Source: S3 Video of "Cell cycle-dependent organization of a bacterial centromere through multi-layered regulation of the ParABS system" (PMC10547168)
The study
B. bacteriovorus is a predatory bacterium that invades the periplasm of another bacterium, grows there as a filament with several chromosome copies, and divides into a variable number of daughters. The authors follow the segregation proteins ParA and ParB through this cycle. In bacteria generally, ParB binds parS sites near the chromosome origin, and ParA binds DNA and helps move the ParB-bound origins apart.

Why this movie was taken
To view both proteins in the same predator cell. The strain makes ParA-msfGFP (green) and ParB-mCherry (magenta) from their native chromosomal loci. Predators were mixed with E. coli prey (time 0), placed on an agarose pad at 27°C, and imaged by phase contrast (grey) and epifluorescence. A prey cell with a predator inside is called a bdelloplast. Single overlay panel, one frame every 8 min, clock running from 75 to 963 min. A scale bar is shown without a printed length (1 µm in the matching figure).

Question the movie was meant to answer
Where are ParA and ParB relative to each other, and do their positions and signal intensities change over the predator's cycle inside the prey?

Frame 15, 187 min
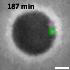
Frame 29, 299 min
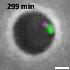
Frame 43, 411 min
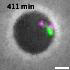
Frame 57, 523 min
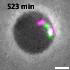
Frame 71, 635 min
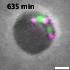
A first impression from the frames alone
ParA crosses to the far side of the single origin just when a second ParB patch is first suspected. Frames: after more than five hours as a peripheral cluster, ParA at 403 min is nearly gone from that site and forms a diffuse cloud beyond the ParB focus. It is back at its old site at 411, when two ParB patches are suspected, and is a stretched faint band at 427. Inference: the first origin duplication, or a threshold in ParB loading, may switch ParA from a stable polar store to a mobile DNA-bound pool. If so, the onset of segregation is a sudden change of ParA state rather than a gradual rise. The event is one frame long, and a focus change may exaggerate it.

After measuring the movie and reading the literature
ParA starts switching sides around first origin splitting
In the one growing predatory bacterium where both proteins were filmed, a DNA-segregation protein that had stayed in one place for over five hours jumped past the marked chromosome origin, one frame before that mark was first seen as two spots, and then kept moving back and forth.

What cannot be tested comes first. Whether origin duplication causes the switch needs replication and nucleoid markers, faster imaging and many two-colour cells. Here there is one two-colour cell.

In that cell a young Bdellovibrio has one visible origin mark (ParB) with ParA beside it. The reader saw ParA leave for the far side of ParB at 403 min. The pixels confirm it. ParA lay more than 5 SD from its quiet position in 0 of 41 frames up to 395 min and in 8 of 21 frames from 403 to 563 min. At the old site it fell from 103 to 30 while its sum did not fall, so protein was redistributed. Phase sharpness was normal, no frame was repeated, and the prey's rim did not shift.

The event is not one frame long. A weak far cloud is present at 395, ParA returns at 411 and 419, and it leaves again at 427-443 and later. So 403 is the first full excursion of a lasting mobile phase.

ParB shows one peak through 403, two at 411 and 419, one at 427 and two at 435. ParA therefore moves one frame before two spots are resolved. But ParB is already stretched at 403, looked wide earlier, and the images were denoised, so the order remains open. ParB brightness rises before the jump, so a loading or size threshold serves equally well. The "polar store" is not supported: in attack-phase cells ParA follows the nucleoid without pole bias.

The ParA-only movie S2 goes against a single sudden onset. It is quiet until about 230 min, shows small shifts at 235 and 250, and moves broadly only from about 360; its change point depends on the window. Quiet-then-mobile therefore holds in 2 of 2 ParA cells, abruptness in 1 of 2, and timing against ParB in the only testable cell. S1 shows one ParB focus becoming two at about 308-332 min, but carries no ParA.

The paper describes moving ParA clouds with ParB at their edges; its panels of this cell skip from 211 to 435 min, and neither its model nor S2 Fig adds an onset. The nearest known result is F-plasmid ParA, which begins to flip when the nucleoid constricts; single plasmids oscillate in longer cells, and Vibrio chromosome 2 ParA2 oscillates. This is best taken as a new case of a known transition. What remains new is a timing seen in one cell.

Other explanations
1. Threshold of length, nucleoid shape or ParB amount rather than duplication. For: ParB peak rises at 371-387, before the jump; F-plasmid ParA asymmetry rises abruptly at nucleoid constriction, and single plasmids oscillate in longer cells. Against: length and nucleoid not measured. About 45%; a version of the main explanation.
2. Earlier excursions missed by 8 min sampling. For: Vibrio ParA2 crosses in 30-60 s and oscillates with a 4-6 min period; S2 at 5 min shows early brief shifts. Against: 0 of 41 earlier S3 frames show one. About 20% as the whole explanation of the sudden onset.
3. Focus change or fading. For: the far cloud is diffuse. Against: total, phase sharpness and ParB brightness hold; it recurs. About 5%.
4. The predator turned or tilted. For: ParB also moved 3-4 px toward the old ParA side. Against: dark body stays, ParB does not swap ends, ParA is back at 411. About 7%.
5. Denoising or compression. For: the paper denoised the Fig 1G channels and the AVI is colour-blocked. Against: unlikely to move a conserved signal over several frames. About 3% for the ParA move; higher for the faint ParB doubling at 411-419.

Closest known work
All opened as passages, not in full.
Nearest: PMC11067062 - F-plasmid ParA flips between cell halves; asymmetry rises abruptly once the nucleoid constricts, and flips are triggered by a plasmid crossing to the ParA-rich half. Same: a quiet phase followed by flips. Different: E. coli plasmid, thousands of cell cycles, trigger identified.
Source PMC10547168 - dynamic ParA clouds in Bdellovibrio; no onset timing found.
PMC9662831 - single plasmids oscillate in longer cells; threshold idea, plasmid cargo.
PMC10287910 - V. cholerae chromosome 2 ParA2 oscillates pole to pole in about half the cells (plasmid-expressed); says this is not consistently seen for chromosomal ParAs.
PMC6007833 - Mycobacterium ParA and ParB around ParB splitting; one focus goes to or stays near high ParA.
PMC7186360, PMC11318664 - other Bdellovibrio work; no ParA onset found in the passages read.
Left as new: only the timing, in one Bdellovibrio cell, of the first ParA excursion next to the first resolved ParB pair.

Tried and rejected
Measurements that went against the reading:
- S2 is not one sudden switch. Its best change point is 230-235 min, driven by brief shifts at 235 and 250; further >5 SD frames come from 285 min and nearly every frame from 360. Mean step 0.2-0.4 px before 230 min, 1.3 at 230-280, 0.5-0.6 at 280-380, 1.8 from 380. Its change point also moves with the window used: 210 min if cut at 355 min, 365 min if started at 280.
- ParA is not still at 395: a weak far cloud precedes the jump.
- The second ParB focus vanishes at 427 and 459, so 411 is not a clean splitting time.
- ParA position against lower-site ParB after 403: Spearman -0.24, p=0.30, no support.
- ParB width as a duplication clock: too noisy.
- Summed ParA is somewhat higher after 395 than before; it is not exactly constant.
Method rejected: colour difference alone, which hides ParA lying over ParB, with a badly placed far region; replaced by unmixing.
Artefacts tested, not supported: focus loss, repeated frames, saturation, whole-prey shift.

